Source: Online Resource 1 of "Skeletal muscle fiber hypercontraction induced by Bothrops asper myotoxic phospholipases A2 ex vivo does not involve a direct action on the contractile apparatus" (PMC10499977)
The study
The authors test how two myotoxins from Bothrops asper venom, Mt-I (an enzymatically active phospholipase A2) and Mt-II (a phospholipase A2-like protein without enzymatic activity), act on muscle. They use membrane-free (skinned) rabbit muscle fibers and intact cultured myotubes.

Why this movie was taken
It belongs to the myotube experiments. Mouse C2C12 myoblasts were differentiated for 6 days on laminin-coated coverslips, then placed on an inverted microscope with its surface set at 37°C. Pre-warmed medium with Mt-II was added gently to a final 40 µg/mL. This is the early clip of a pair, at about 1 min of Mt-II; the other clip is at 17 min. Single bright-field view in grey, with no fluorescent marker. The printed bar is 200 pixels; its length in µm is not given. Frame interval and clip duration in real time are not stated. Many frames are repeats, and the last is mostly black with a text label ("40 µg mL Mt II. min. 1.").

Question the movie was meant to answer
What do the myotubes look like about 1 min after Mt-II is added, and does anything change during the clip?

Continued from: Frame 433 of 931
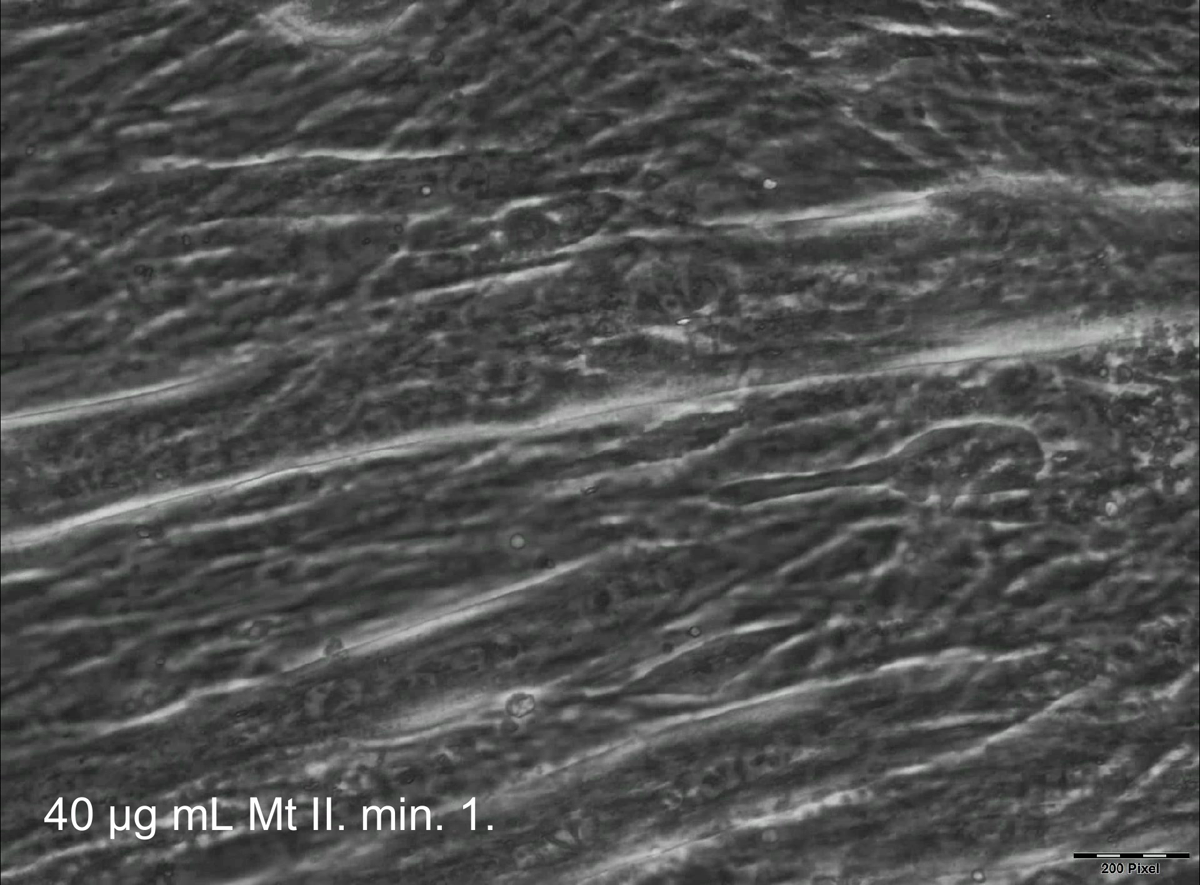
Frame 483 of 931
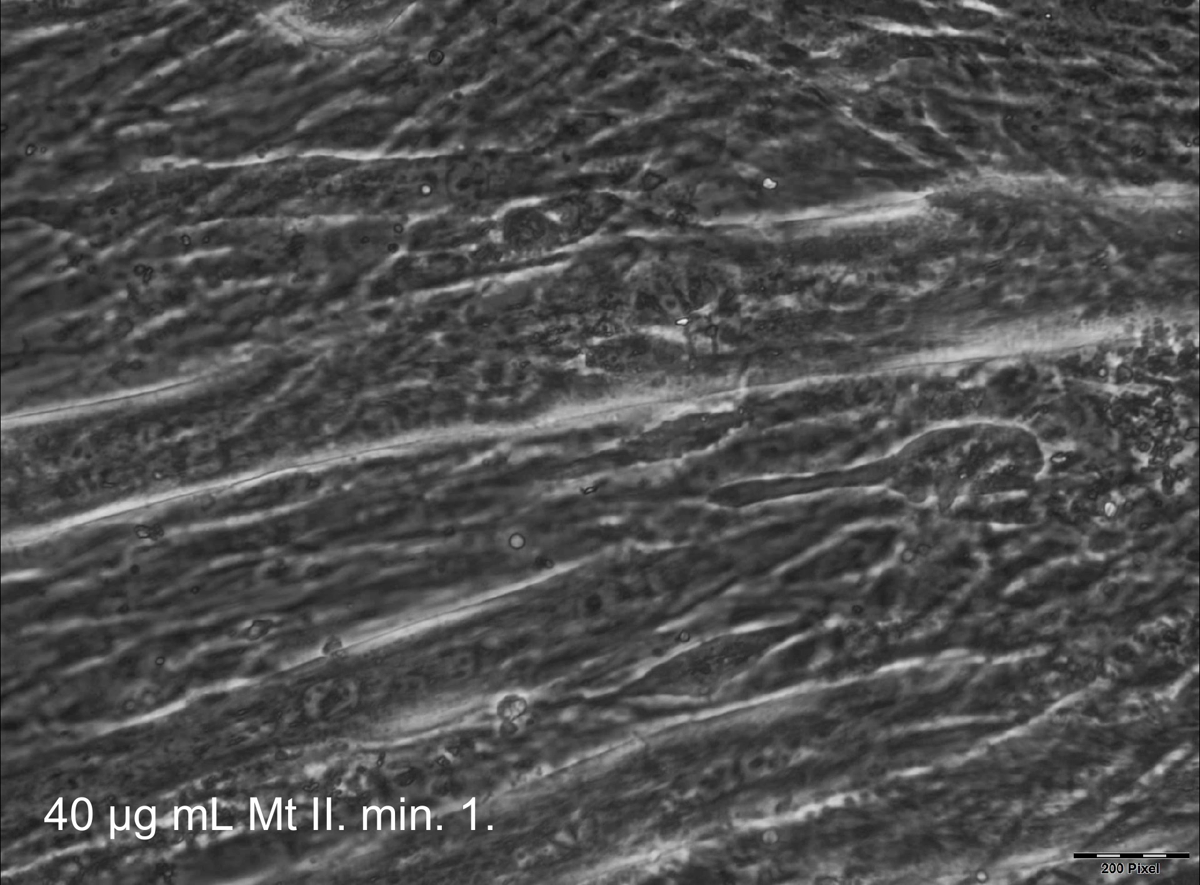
The myotubes still show no contracture, swelling or detachment after the stage move. The broad myotube keeps its borders and width, and the club-shaped cell keeps both its slender tip and its smooth, rounded end. That rounded end is therefore not visibly retracting here, so it is probably the cell's standing shape rather than an ongoing response to Mt-II.

The beaded patch beside it stands out more strongly, but so do specks and granules across the whole field, because the blur of the stage move has cleared. Its beads keep their places and do not spread or grow, which weakens the case for active blebbing without excluding damage that came earlier.

The rounded body creeps on in its earlier direction, with the small particle ahead of it in pace, and its internal pattern changes, perhaps as it rolls or passes through focus. A small sphere closer to the broad myotube stays put, so it is probably stuck to a cell surface. An early leak could still be invisible.

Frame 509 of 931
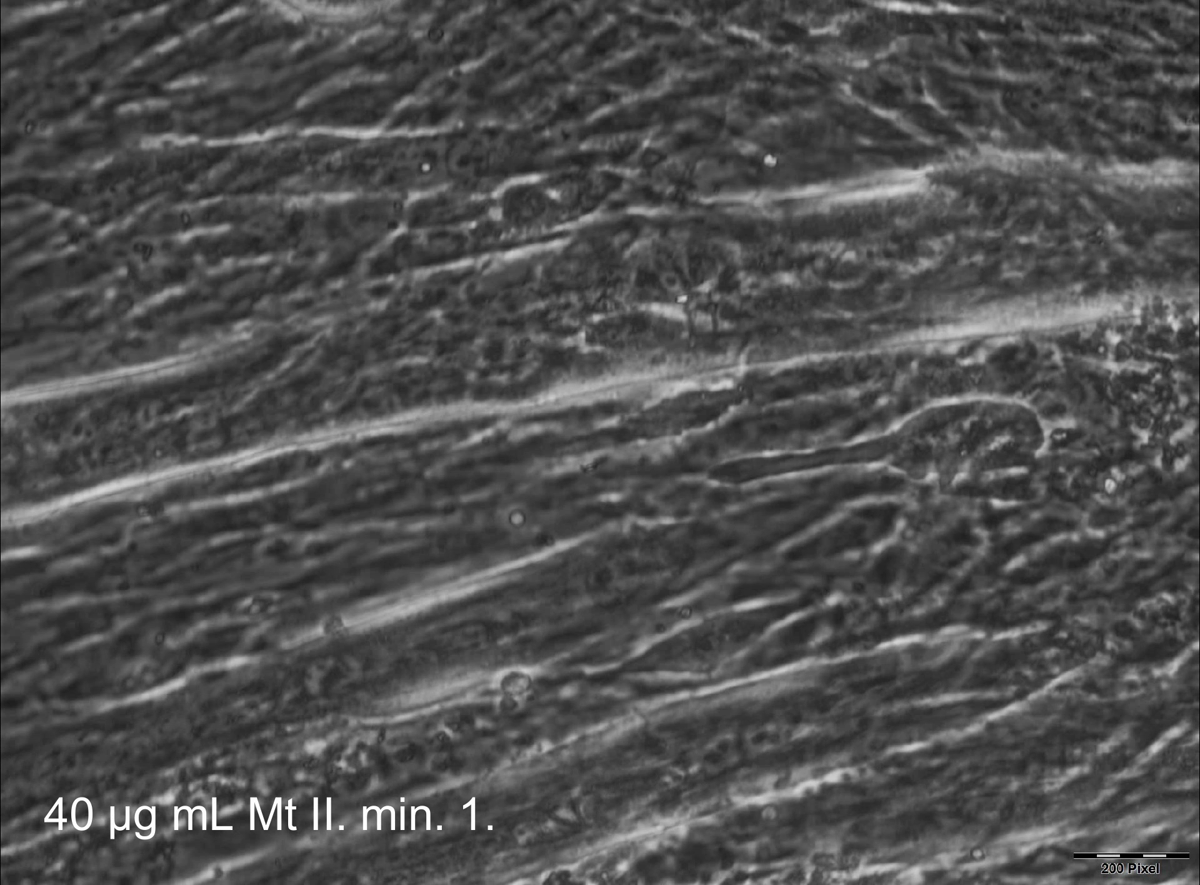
The myotubes still hold their length, width and attachments, so Mt-II has produced no visible contracture or swelling here. The broad myotube, the club-shaped cell and the small sphere all shift by nearly the same distance in the same direction, and the spacing between them is kept. That is a slow movement of the stage; shortening would have drawn attached points on a cell closer together.

In a myotube below the club-shaped cell's slender tip, a row of probable nuclei with dark, nucleolus-like spots becomes easier to see, then softens as fine detail fades across the field while it moves. Motion blur explains this better than nuclear condensation, and the row keeps its arrangement.

The beaded patch moves with its neighbours and does not visibly spread, which again favours standing debris or earlier damage over active blebbing. The rounded body has barely moved relative to the cells, so it is probably loosely stuck. Toxin binding or a small Ca2+ leak would remain invisible.

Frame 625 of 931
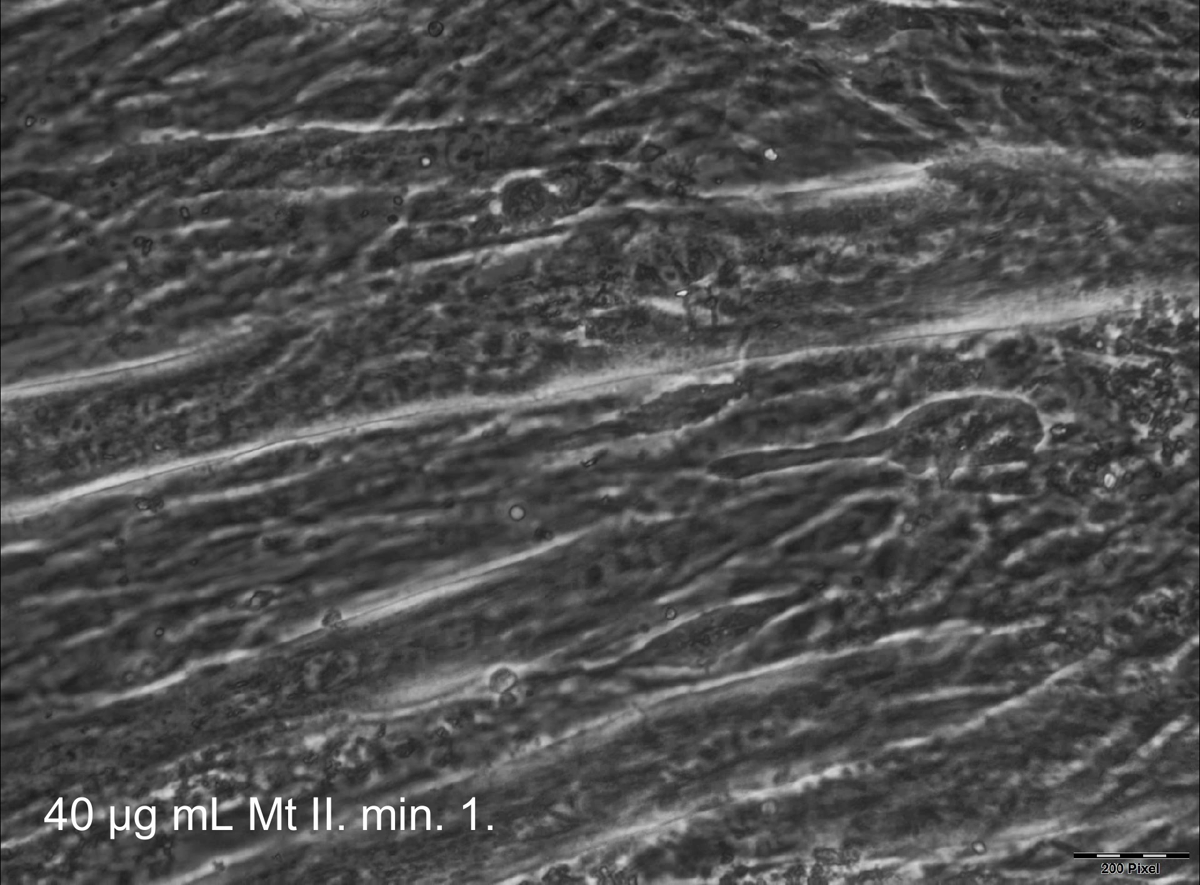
The myotubes still show no contracture, swelling or loss of attachment, so any Ca2+ entry caused by Mt-II remains too small to drive visible shortening, or has not begun. The broad myotube keeps its width and continuous borders, and the club-shaped cell keeps both its slender tip and rounded end; the slight common displacement of the cells is stage movement. In the myotube below that tip, the probable nuclei and their dark, nucleolus-like spots gain and lose contrast repeatedly without rearranging, while bright cell borders nearby stay sharp. That is a compression effect on faint detail, not condensation. A spindle-shaped cell below them, perhaps unfused, shows finer granules without shortening.

The rounded body and a small particle near the spindle-shaped cell creep in the earlier flow direction, while the small sphere stays with the cells. The rounded body is thus dragged slowly over the surface, not fixed there. The beaded patch beside the club-shaped cell does not spread, so active blebbing remains unsupported. Toxin binding or a small leak could still go unseen.

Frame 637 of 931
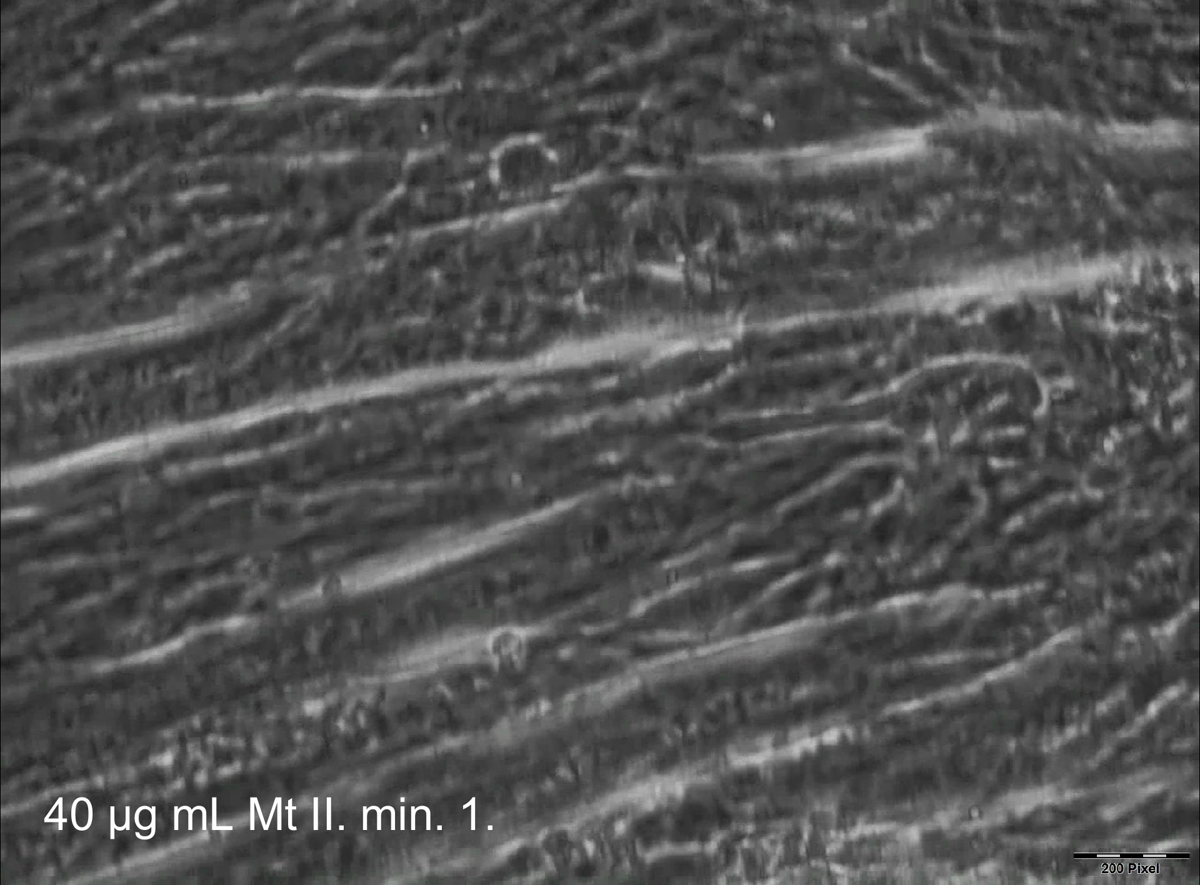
The myotubes show no visible contracture or loss of attachment. The broad myotube, the club-shaped cell's rounded end and the small sphere all slide together by about the same distance while keeping their spacing, so the stage or field is moving. Shortening driven by Ca2+ would instead pull neighbouring points on a cell together or tear its ends from the laminin.

The club-shaped cell's slender process and the granular interior of the spindle-shaped cell become hard to make out, but fine detail is lost across the whole field at once as the movement smears the image. This cannot be read as cytoplasm emptying, granules dissolving or a process retracting. The same blur hides any small blebs, and the rounded body's ragged outline is no evidence of new damage. This interval therefore speaks only against gross shape change; a small Mt-II-induced leak remains untested.

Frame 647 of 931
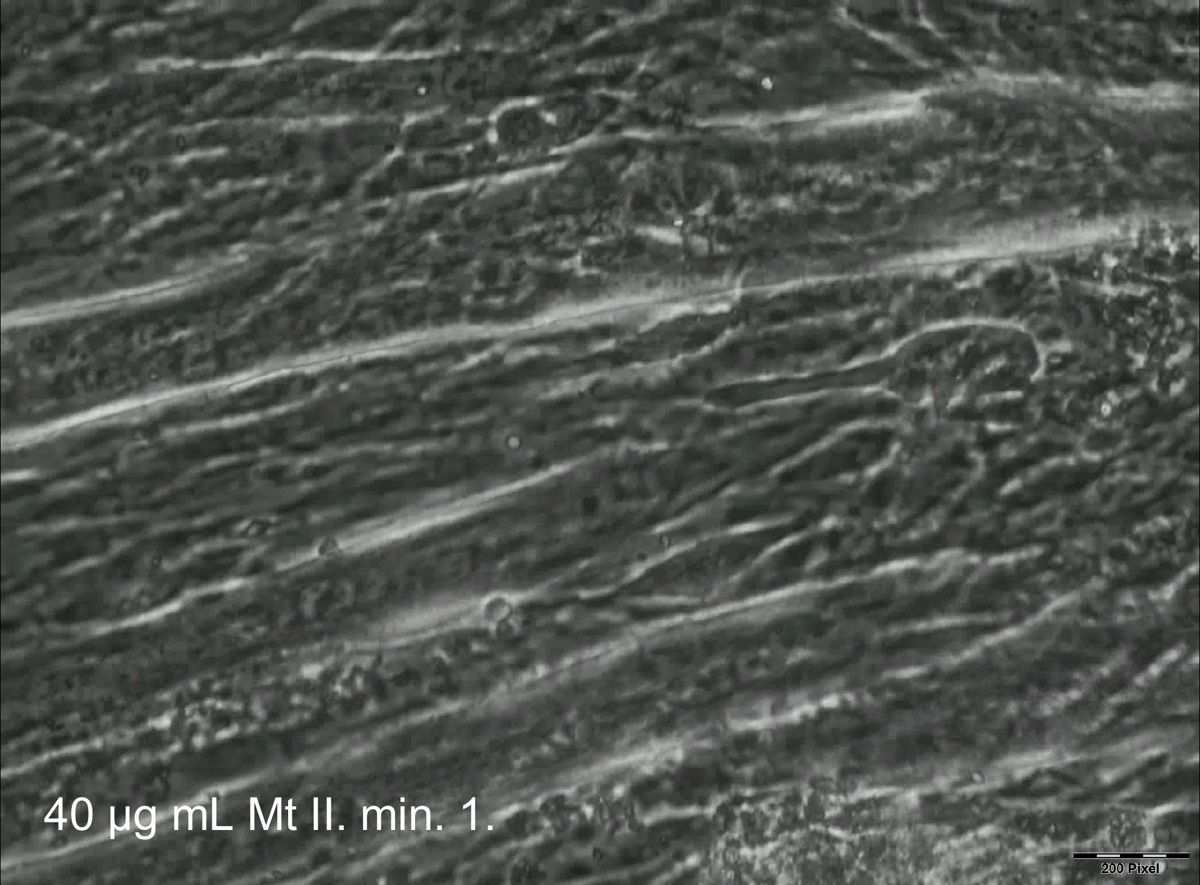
The myotubes come through the stage movement still extended and attached, so Mt-II has not yet visibly driven the sustained, Ca2+-dependent shortening expected from a large sarcolemmal leak. The broad myotube, the club-shaped cell and the small sphere all move together by about the same distance. As the image sharpens, the club-shaped cell regains its slender process and rounded end in their earlier arrangement, which confirms that blur, rather than retraction, had hidden them.

The rounded body again shows a smooth outline beside the small dark structure fixed on the myotube below, and neither has visibly changed place relative to the cells. The body still looks like loosely held debris or a dying cell.

The move brings more of a coarsely granular area at the lower edge into view. Debris, a cell that died earlier or toxin-damaged membrane could all look like this; without an earlier full view it cannot be credited to Mt-II. A small leak remains possible.

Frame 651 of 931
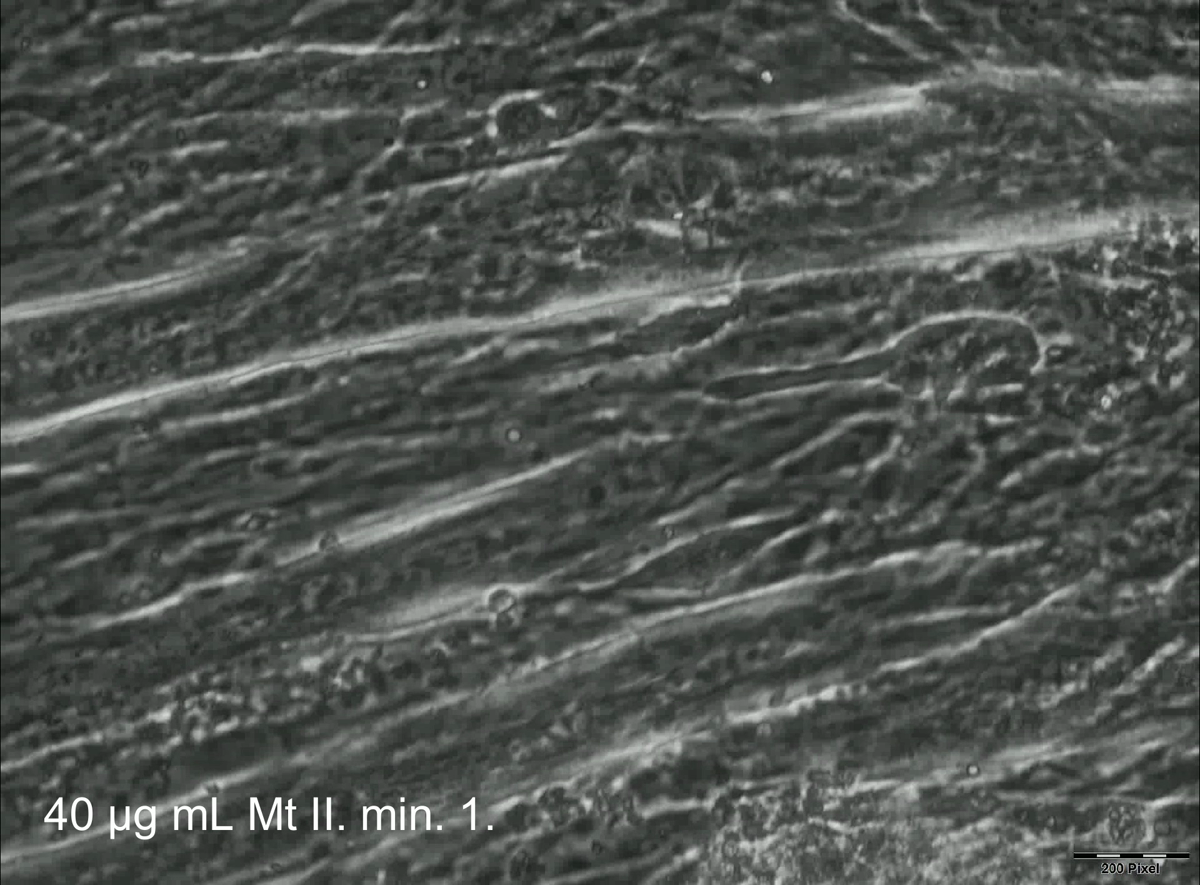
The myotubes stay extended and anchored as the field keeps sliding, so this short interval shows no contracture that would point to a large Ca2+ entry. The broad myotube, the club-shaped cell and the lower myotubes all move by nearly the same small distance, without cell borders drawing together. The club-shaped cell keeps its slender tip and closed, rounded end, and the edges of the lower myotubes become crisper without new bulges, as expected when movement blur eases.

The rounded body, the particle near the spindle-shaped cell and a dark, round spot beside it show no flow-directed slip that can be told apart from the common movement in so short a step. The dark spot has moved along the same path as the particle over the earlier part of the clip, so it is probably also a particle above the cells rather than a nucleus or vacuole inside one. The coarsely granular area at the lower edge shows no clear spread. Toxin binding or a small, compensated leak could still be present unseen.

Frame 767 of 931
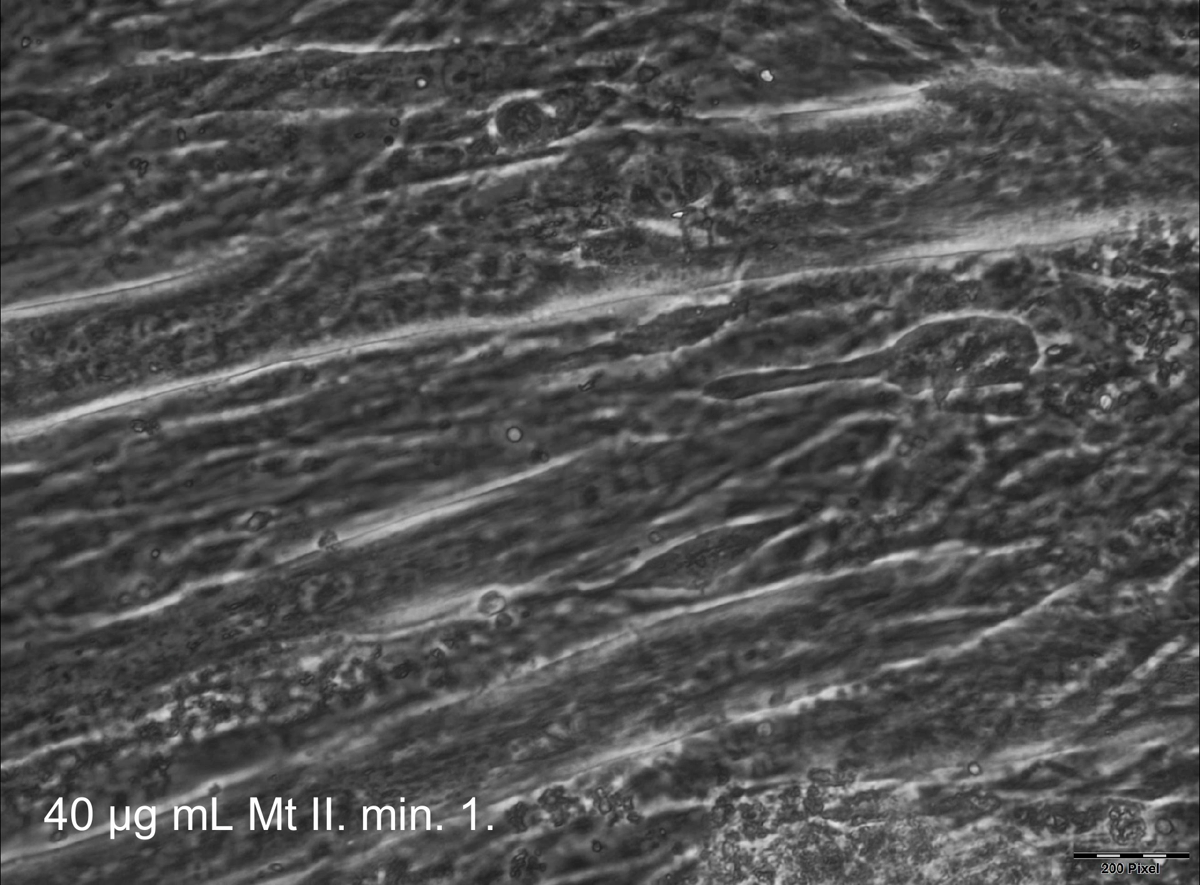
The myotubes remain extended and anchored with the field now steady, so Mt-II still has not driven visible contracture or swelling. The broad myotube keeps its width, the club-shaped cell keeps both its slender tip and rounded end, and neither the beaded patch nor the granular area at the lower edge clearly spreads.

Inside the myotube below the spindle-shaped cell, a row of probable nuclei or coarse organelles stands out, fades, returns and fades again in the same places. Strong borders do not fade with it, so faint detail is being lost and restored by video compression; condensation or cytoplasmic collapse should not reverse this way. The spindle-shaped cell looks more granular within an unchanged outline, which fits a clearer image better than injury.

The rounded body and the particle beside the spindle-shaped cell creep on in the flow direction. The dark spot drifts the same way, nearly as far as that particle, which a nucleus or nucleolus inside an anchored cell could not do. An early, well-compensated leak remains possible.

